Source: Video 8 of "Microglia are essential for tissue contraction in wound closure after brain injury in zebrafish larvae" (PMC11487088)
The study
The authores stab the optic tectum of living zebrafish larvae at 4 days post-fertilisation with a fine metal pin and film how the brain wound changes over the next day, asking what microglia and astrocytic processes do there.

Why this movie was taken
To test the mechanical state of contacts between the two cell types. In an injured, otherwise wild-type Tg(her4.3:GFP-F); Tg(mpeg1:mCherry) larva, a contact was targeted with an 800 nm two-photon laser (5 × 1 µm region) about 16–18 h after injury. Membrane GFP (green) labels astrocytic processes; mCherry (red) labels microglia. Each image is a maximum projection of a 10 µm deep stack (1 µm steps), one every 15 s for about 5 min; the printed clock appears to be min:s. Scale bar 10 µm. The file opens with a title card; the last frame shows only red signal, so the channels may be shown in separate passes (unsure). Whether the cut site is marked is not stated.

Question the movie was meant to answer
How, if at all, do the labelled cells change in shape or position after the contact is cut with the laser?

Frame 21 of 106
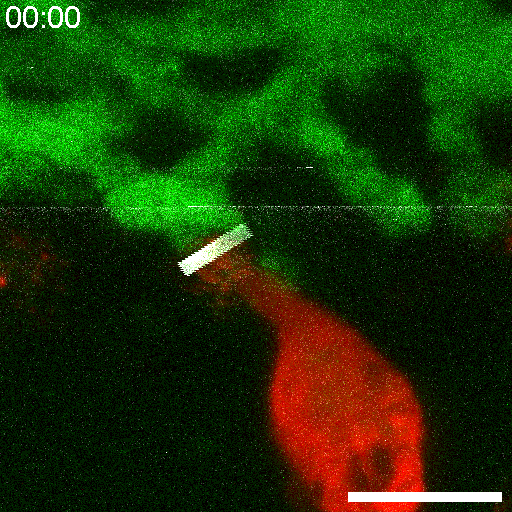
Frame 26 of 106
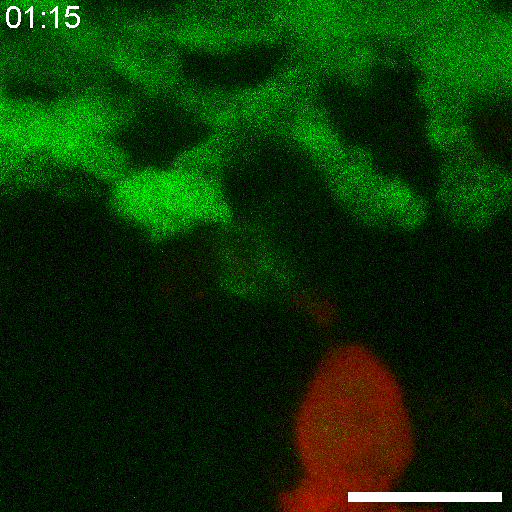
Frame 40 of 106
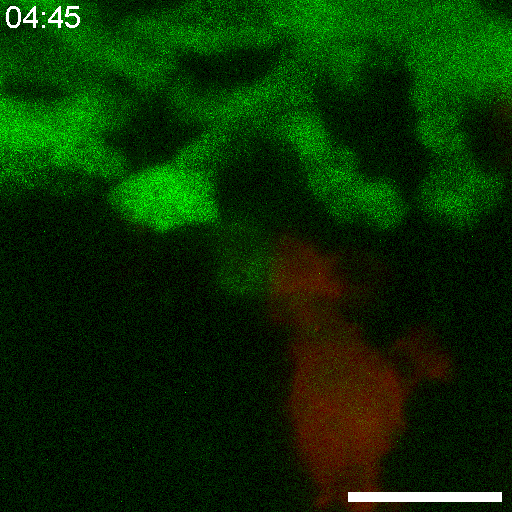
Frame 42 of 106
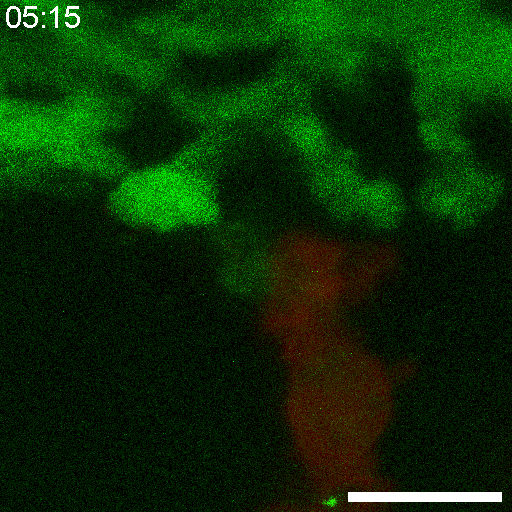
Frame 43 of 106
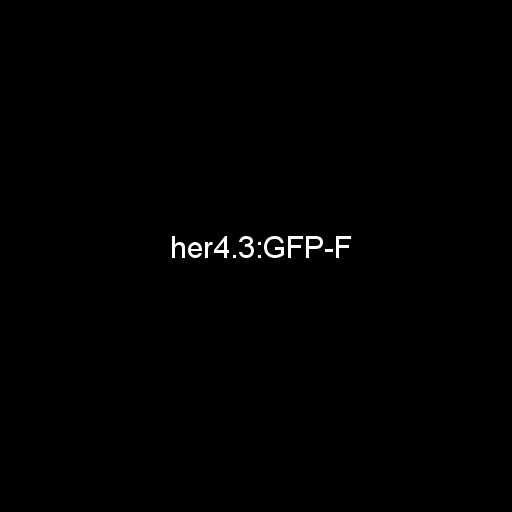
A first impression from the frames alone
The arm returns in minutes as a thin stalk with a swollen tip, along the line of a bead left after the cut. Seen: at 0:15 the front is blunt with a single mCherry bead ahead of it (frame 86 pass). A hair-thin thread appears at 0:45, a swollen tip on a narrow stalk by 1:15-1:45, and a broad arm from 2:30. The tip swells before the stalk widens, unlike an ordinary lamella spreading from the body. Inference: cytoplasm may be refilling a surviving membrane tether, so the cut could have been incomplete, with the contact's membrane link outlasting its load-bearing part. A new filopodium with a widening tip, or a bulbous tip like those known for microglial processes heading to laser damage, remains possible.

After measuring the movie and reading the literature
Cut microglial arm regrows as a bulb-tipped stalk
In one filmed microglial cell whose contact was cut by laser, the cell pulled back and within about a minute sent out a hair-thin process whose tip swelled before the stalk thickened; this looks more like a fresh process than the refilling of a surviving thread, though an invisible thread cannot be excluded.

What cannot be tested comes first. The microglia carry cytosolic mCherry, filmed every 15 s, so a membrane tube empty of cytoplasm would be invisible. Neither a tether nor an actin-driven process can be shown directly, and the event is one cell, one cut.

The sequence itself is real. After the cut the front is blunt, with a faint red bead some 2.6 µm ahead, at the tip of a weak green lobe; it is too red for GFP bleed-through. At 0:45 a hair-thin thread reaches towards that place. By 1:15 there is a 2.9 µm head on a 0.7 µm neck, and the neck widens until a broad arm stands there from 2:30.

Refilling of a surviving tether does not gain support. Near the front no thread is found at 0:15 or 0:30 (z at most 2.3), whereas the 0:45 thread pasted into those frames is recovered at z 18-30. The bead fades instead of filling. Against this, a looser line search was weakly positive in the gap, the outer band is marginal (z about 3), and the thread ends near the bead and an edge of the former arm. A far dimmer link is not excluded.

A new thin process is sufficient. The authors report cut processes returning at 0.18 µm/s in two fast-filmed cells, which covers about 2.7 µm between two frames here. Thin filopodia of tectal microglia extend at 11.78 µm/min in another study. This same cell makes hollow, tip-heavy protrusions on uncut flanks, and bulbous processes are described in zebrafish microglia, including after laser ablation of neurons.

The shape did not repeat. In Video 9 the cut arm shortens from a tapering stump, then regrows as an evenly widening arm; a head wider than its neck comes only at about 42-51 s, once at the contact. Video 9 therefore supports quick regrowth, not a thread that swells at its tip. Fig S5B shows a swelling on a thin process in another cell, without the frames between. The four other movies opened contain no cut.

The paper covers this partly: it plots the return in fast recordings, but shows this cell only for the first minute, with masks that omit bead and thread. What is left as new is the shape of one regrowth. That damage attracts it and actin builds it is inference. It is no evidence that the cut was incomplete; membrane-labelled microglia filmed below one second would test the tether.

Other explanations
1. Surviving membrane tether refilled by cytoplasm, cut incomplete (about 15%). For: bead in line with the later thread; thread complete within one frame; weak positive in the loose line search; in V9 the cut arm persists as a continuous thin taper for 3-4 s before shortening. Against: strict ring test finds no thread near the front at 0:15-0:30; the bead fades rather than fills; similar shapes form at uncut flanks. An empty tether is below the detection limit of cytosolic mCherry.
2. New process guided by a leftover: bead, arm remnant or astrocytic lobe (about 12%). For: thread points at the bead and the new arm abuts the green lobe. Against: one event; the laser-damage target explains the direction equally well.
3. Out-of-plane motion or display artefact (about 3%). Against: projection of a 10 µm stack, smooth progression, red-only signal.

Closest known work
Nearest: PMC11487088 (source, opened in passages): same experiment; reports recoil and return in two fast-filmed cells. Left as new: only the shape of the return (thread, then head, then stalk) and the bead, in 1 cell.
PMC9674339 (opened in passages): zebrafish tectal microglia; thin actin filopodia extend at 11.78 µm/min, thick branches at 6.16 µm/min, phagosomes form at branch tips. Same cell type, matching speed; no cut arms in the passages read.
PMC4553390 (opened in passages): zebrafish spinal microglia have filopodia-like and bulbous-tipped processes, and bulbous protrusions tipped with phagocytic cups after UV ablation of neurons. Same tip shape after laser damage; neurons, not microglial arms, were targeted.
Bernier 2019: only as cited in the review history, not opened. Searches for re-extension along a residual thread gave no matching title or opening.

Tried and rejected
GFP bleed-through as source of the bead: rejected. Thread already present at 0:15-0:30: strict ring test with injection negative near the front, marginal at 24-32 px; loose line search weakly positive. Both are reported; the second lacks a halo-matched null. V9 as a repeat of the bulb-first shape: rejected by width profiles; my first reading from the pictures was too generous. V9 kymograph with fixed thresholds: not used, confounded by background and sideways swing; the authors' S5C used instead. Old-arm centre line as thread path: the thread lies by the upper edge. Red fading (body 137 to 52) does not alter the early sequence.

